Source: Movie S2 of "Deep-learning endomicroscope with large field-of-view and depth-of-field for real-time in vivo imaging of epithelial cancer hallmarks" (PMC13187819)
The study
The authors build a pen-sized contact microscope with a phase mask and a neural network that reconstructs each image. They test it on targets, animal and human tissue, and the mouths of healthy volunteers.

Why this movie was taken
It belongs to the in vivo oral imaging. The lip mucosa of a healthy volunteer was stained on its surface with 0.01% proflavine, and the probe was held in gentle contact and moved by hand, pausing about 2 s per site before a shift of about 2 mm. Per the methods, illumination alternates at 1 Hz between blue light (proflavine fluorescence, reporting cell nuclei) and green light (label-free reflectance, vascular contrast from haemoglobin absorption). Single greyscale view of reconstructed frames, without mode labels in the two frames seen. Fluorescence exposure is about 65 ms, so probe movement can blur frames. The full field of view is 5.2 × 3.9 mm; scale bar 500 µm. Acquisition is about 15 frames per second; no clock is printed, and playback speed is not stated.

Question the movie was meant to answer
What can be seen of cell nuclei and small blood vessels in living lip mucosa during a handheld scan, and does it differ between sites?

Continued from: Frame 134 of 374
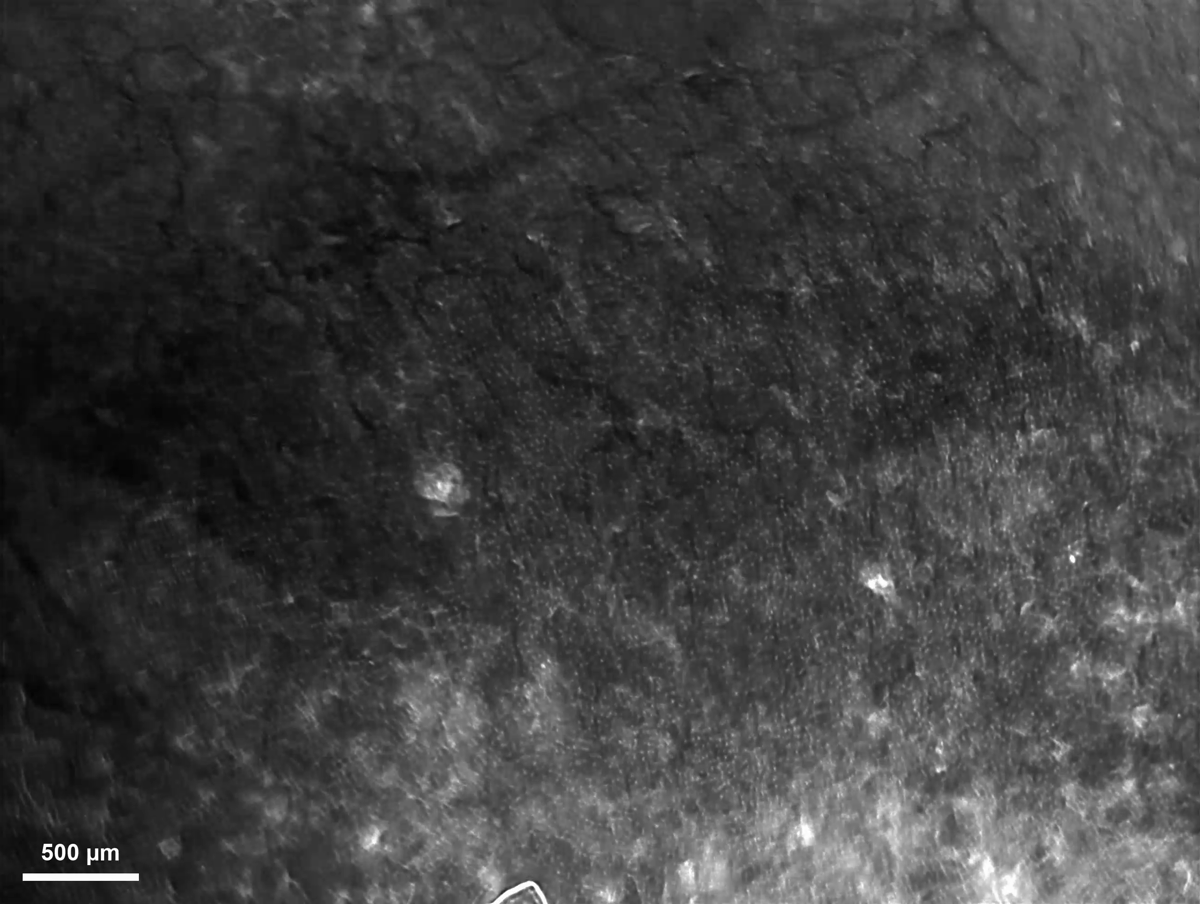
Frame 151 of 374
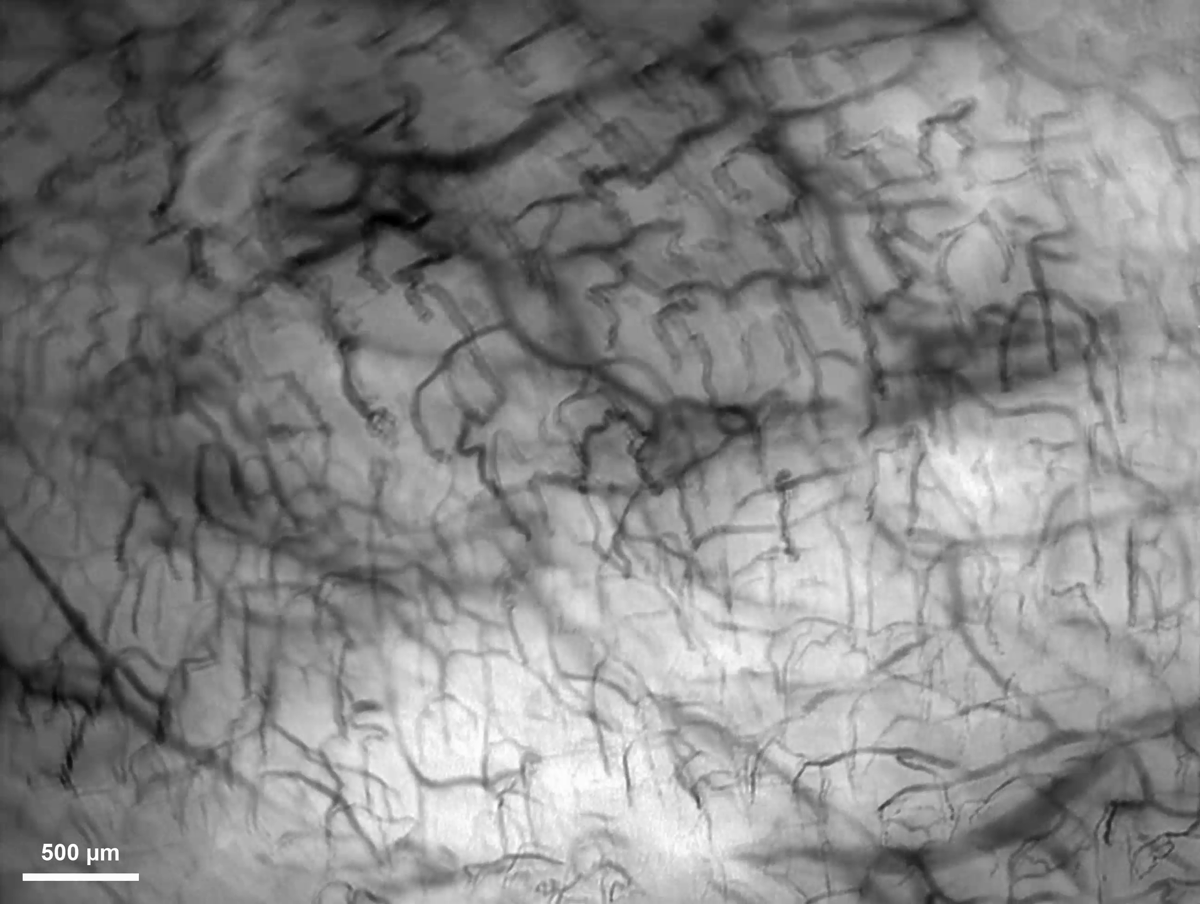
The lip mucosa is almost at rest (landmarks drift roughly 50 µm), so nuclei and capillaries can be compared over the same tissue. Separate superficial nuclei stay evenly scattered, with no obvious rows or clusters over the vessels that then appear. Beneath them, some hairpins resolve as tightly twisted pairs of limbs up to about 350 µm long, with coiled tips, probably capillaries ascending obliquely in the papillae. They join arching vessels that cross broad, deeper ones.

At the very end the capillary bed blurs abruptly, within a single frame: loops near the second pale disc soften and double and the disc smears, while vessels on the opposite side keep more detail. The branching persists, so a sudden, uneven change of contact or focus is likelier than blanching.

The dark hook is less distinct away from the switch, and fine lines strengthen just before the next one, so overlapping illumination adds to them. However, a weaker match between dim fluorescence and the vessel pattern remains throughout the settled frames, so real haemoglobin shadows persist beneath that brief enhancement, together with the broad dim area.

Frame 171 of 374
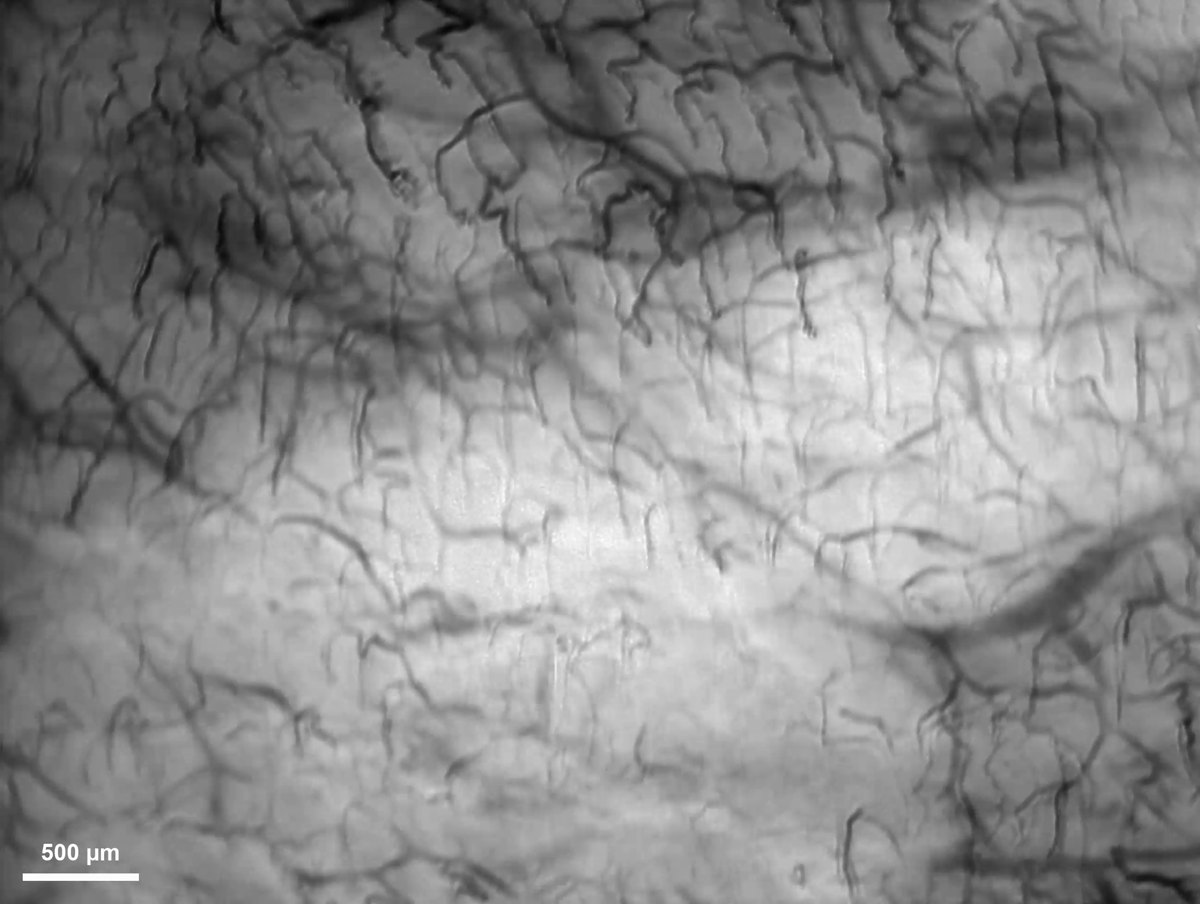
The probe is passing from the earlier site, with its pale discs, to neighbouring mucosa. The round body and a coiled capillary tip both travel about 1 mm, fastest in mid-interval (about 60–70 µm per frame), then slow. Separate nuclei become streaks along the motion, so their number and shape cannot be judged here.

Before the second pale disc leaves, loops that had doubled are sharp again with the same branching, supporting unsteady contact over altered flow. The entering lamina propria is uneven, although motion keeps all of it soft: a broad vessel roughly 180 µm wide, probably a deeper venule, meets narrower branches beside a mesh of loops, while an adjoining pale zone shows fewer, fainter ones. Patchy proflavine-bright material covers part of that zone, so shed cells, keratin or mucus may be scattering light above the vessels; deeper papillae or poorer focus could also explain it.

A curved bright strand rides with the tissue, probably a dye-holding mucus strand or foreign fibre on the surface, since no matching dark vessel appears under green light.

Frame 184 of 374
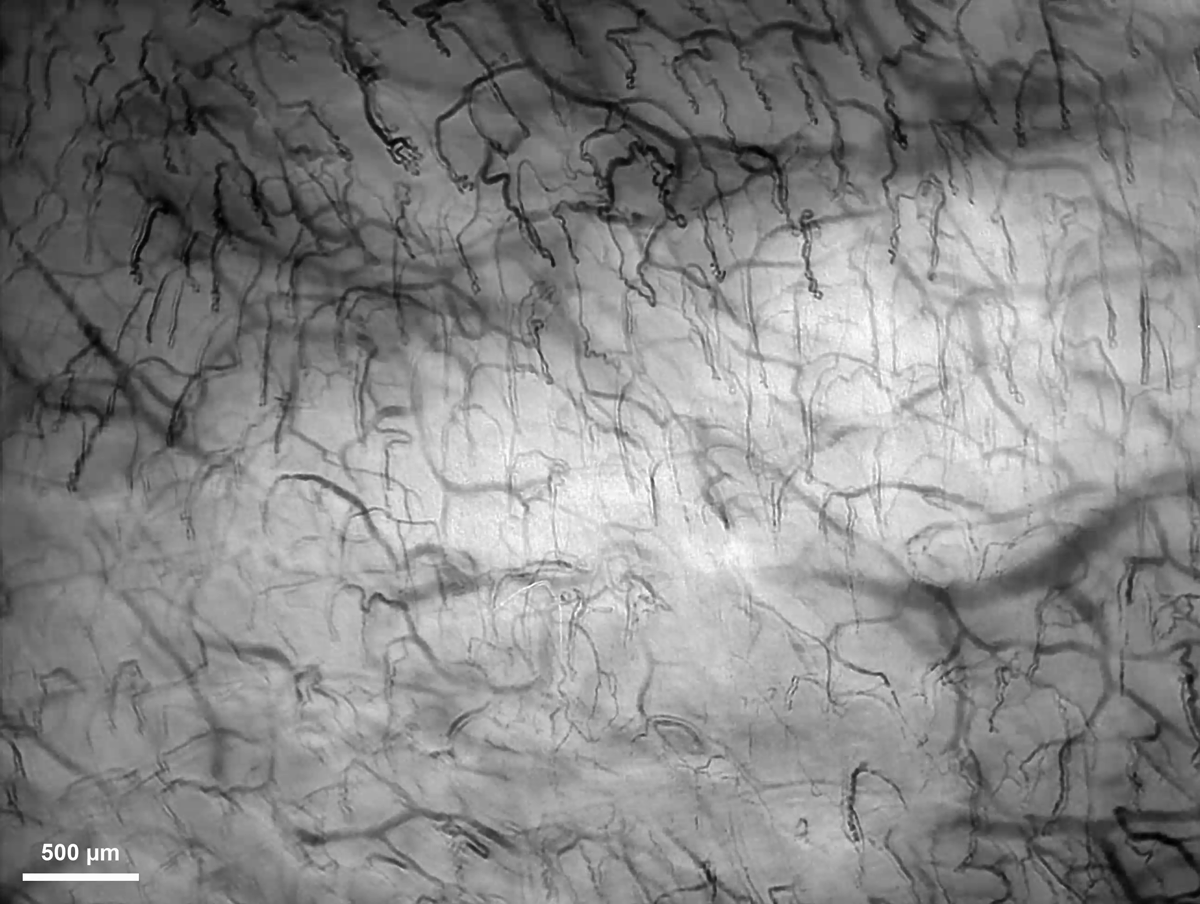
The mucosa comes almost to rest at the new site, letting its surface cells and capillaries be compared. The bed slides only about 150–180 µm further, mostly early, and nuclei blurred at the start of fluorescence become separate points within a few frames. This again points to motion and focus rather than cell loss. The bright patches now contain an even scatter of nuclei, so dye-holding material or shedding cells probably overlie or mingle with an intact surface layer.

When green light returns, fine hairpins with twisted limbs sharpen widely, including in the pale zone that had seemed loop-poor. Blur had hidden many of them, although the loops there still look thinner and fainter. The broad vessel stays soft while capillaries above it sharpen, supporting its deeper position.

The curved strand appears alongside dark vessels near both switches, so the two illuminations overlap there and exaggerate fine dark lines in fluorescence. A weaker match to the vessels remains once the nuclei have settled, as haemoglobin shadows would give.

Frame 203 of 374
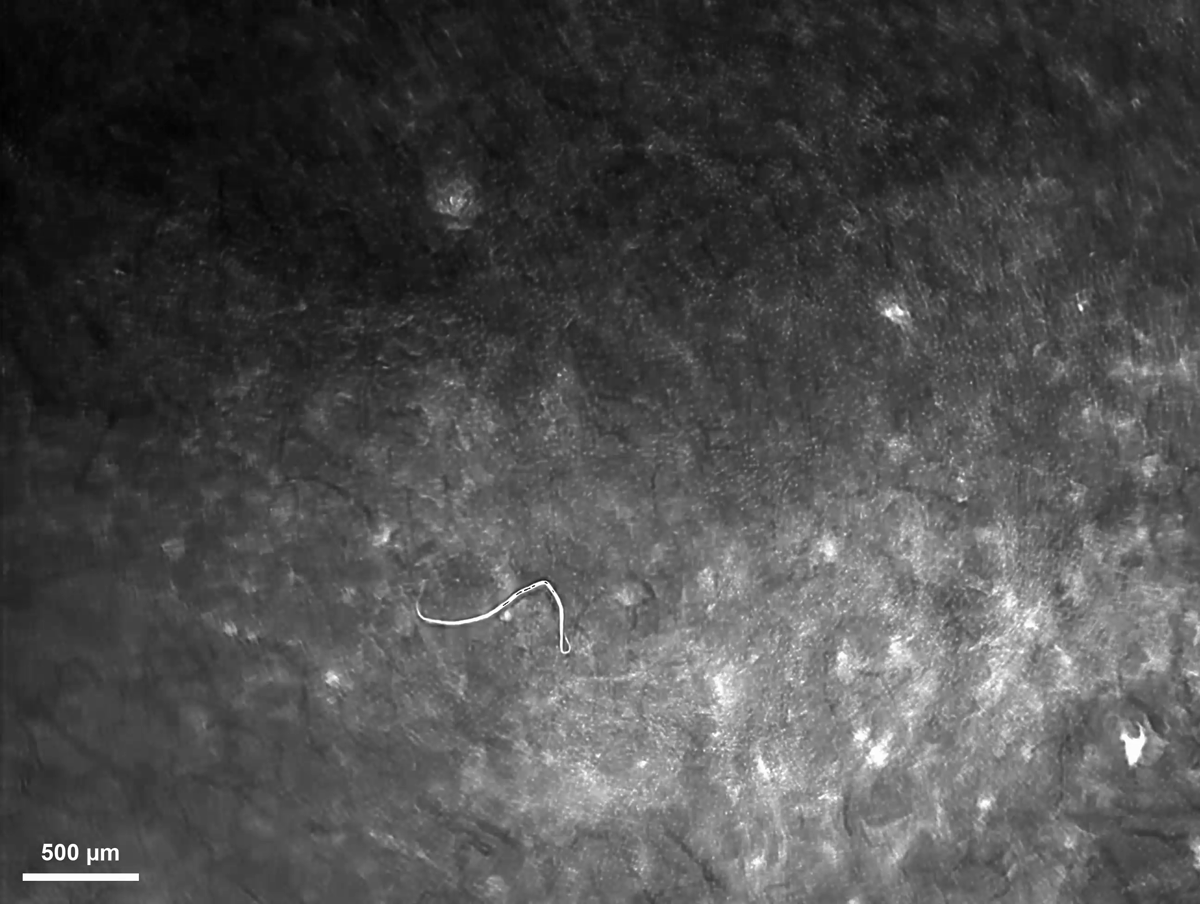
The superficial epithelium stays pinned under the probe while the capillary bed shifts slightly beneath it. Nuclei and surface debris over most of the field move by less than about 3 µm, yet the vessels slide by about 10 µm during the vascular view, and their faint shadows then drift some 10–35 µm under the stationary nuclei. The epithelium is probably held by friction or fluid adhesion at the contact while the loose lamina propria shears. The vessels keep their branching and stay dark, with no visible blanching.

In fluorescence, separate superficial nuclei continue evenly through the bright patches and over the path of the broad vessel, whose own dark band is hard to follow there. Dimmer zones still match the vessel pattern overall, so haemoglobin below contributes, although uneven dye or illumination may too. A very bright, irregular body with a fainter flap is probably a clump of shedding cells or mucus. The round body has no surrounding ring of loops, unlike the first pale disc, so surface mucus or keratin now seems likelier than a gland opening.

Nuclear contrast then drops while a capillary arch and other vessel lines emerge more strongly, although the surface landmarks stay sharp. Returning green light is the likely cause, rather than dye loss or movement.

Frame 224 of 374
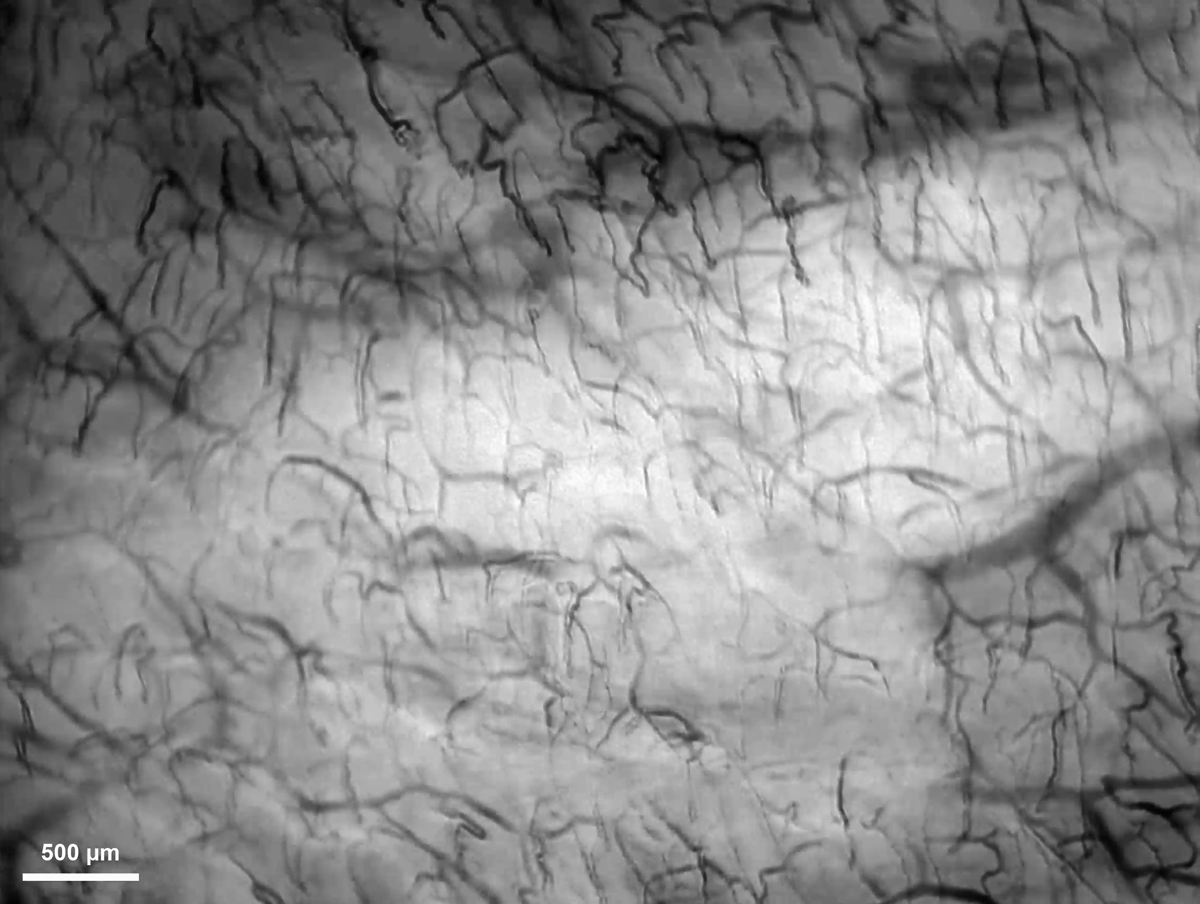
The two layers move separately: nuclei stay within about 3 µm over most of the field through the vascular view, while the capillary bed beneath them slides by roughly 20–40 µm. Faint vessel shadows then drift a further 10–25 µm under still nuclei in fluorescence. The lamina propria is therefore shearing below an epithelium held against the probe, before the surface itself starts to creep by roughly 70–90 µm as green light returns.

In settled fluorescence, separate nuclei stand out in an even scatter, including within the bright patches. The strong vessel traces near the switches weaken, as overlapping illumination would explain, but a faint match to the vessels persists. The surface cells again form no obvious rows over the broad vessel.

The hairpins and main branches keep their arrangement, but the broad vessel's faint continuation beyond its junction almost disappears in the last frame and the tissue there turns paler. Low-pressure venules are easily emptied by contact, so slight local compression is possible and "no blanching" is less secure here. However, finer loops also soften as the tissue moves, so focus, tilt or uneven light remains at least as likely. Recovery of that segment without a focus change would favour compression.

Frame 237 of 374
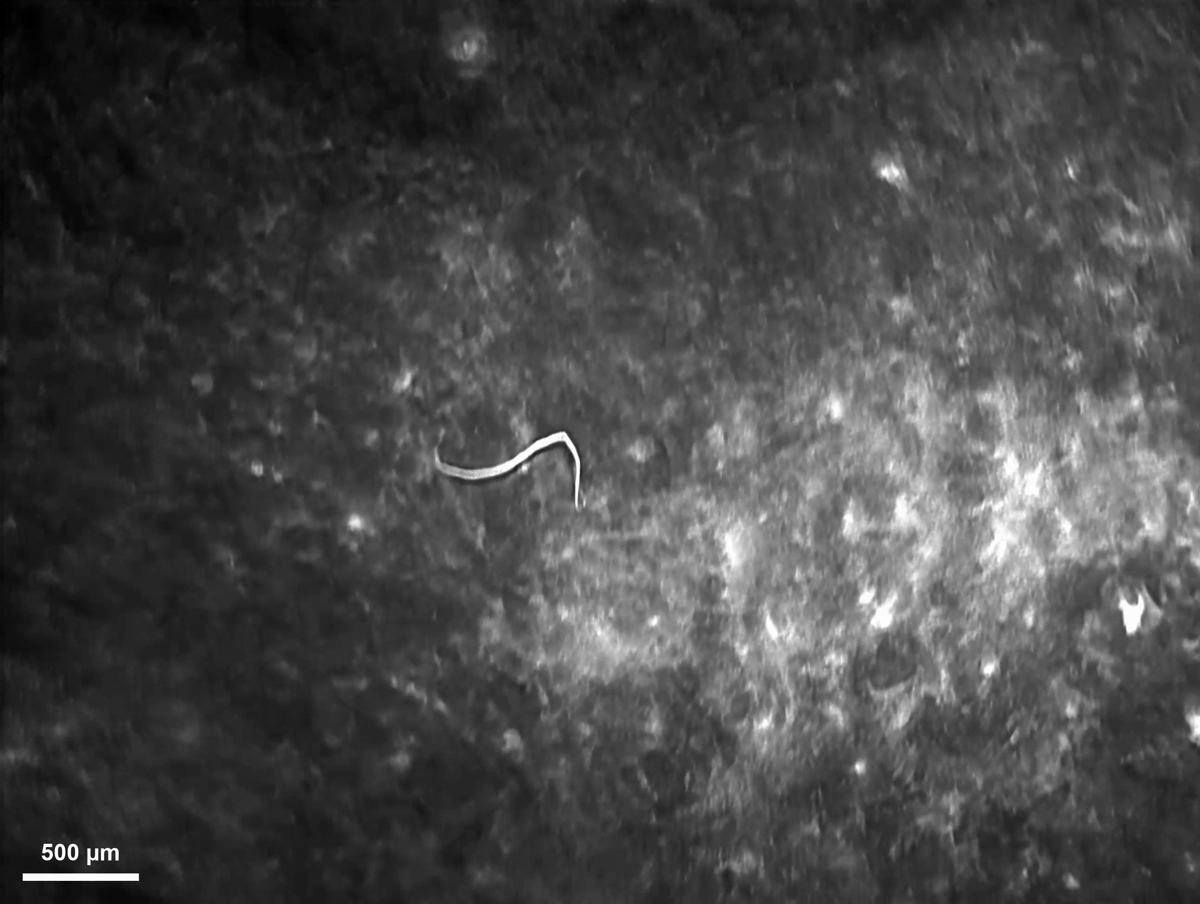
The mucosa is sliding to a new position, carrying its epithelium and capillary bed together. The broad vessel's junction travels roughly 0.4 mm during the vascular view, and the curved strand and very bright irregular body continue the same way at about 40 µm per frame after the switch. Superficial nuclei now form short streaks along that path or merge into haze, so motion, probably with some defocus, hides their spacing and shape rather than cells being lost.

Early in the slide the hairpins soften and double while the broad vessel darkens; some then partly sharpen with the same branching, though far less than at rest. Motion and unsteady contact explain this better than altered flow. Beyond the junction the broad vessel stays pale, with at most a faint grey trace returning. Without clear recovery, local compression remains unproven, and the vessel may simply dive beneath more scattering tissue.

Proflavine-bright material crosses the expected path of that vessel without a matching dark band, again consistent with the dye lying mostly above the blood supply.

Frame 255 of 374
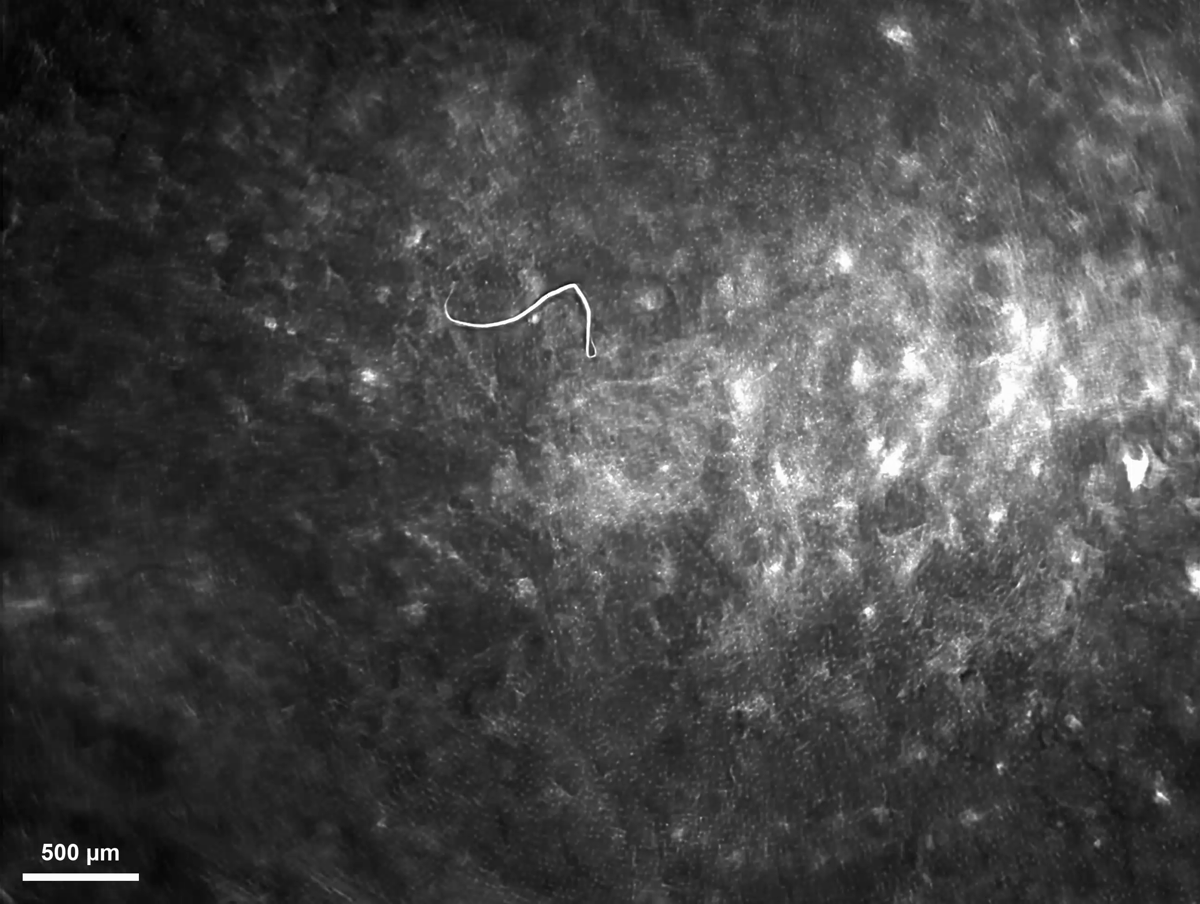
The lip surface becomes readable again as the slide brakes. Strand, bright irregular body and vessels travel about 0.6 mm together, but not steadily: the tissue moves at about 40 µm per frame, briefly reaches about 60, then slows through the vascular view to about 10 µm per frame and nearly stops. Hairpins sharpen progressively as it slows, and when fluorescence returns separate nuclei reappear and the broad, double-edged strand becomes a thin line. Motion blur therefore accounts for much of the earlier loss of nuclei, with changing focus or contact probably adding to it.

The broad vessel's faint continuation beyond its junction also becomes easier to trace. Because it recovers together with the hairpins, as motion ends, blur and contact explain its fading better than a venule emptying and refilling, though slight compression is not excluded.

The entering lamina propria has dense, coiled loops on dark feeders, unlike the sparser, paler central zone, perhaps reflecting papilla shape or depth. Above these loops, resolved superficial nuclei remain evenly scattered, without obvious rows along the feeder, so the surface cells do not mirror the local vascular pattern.

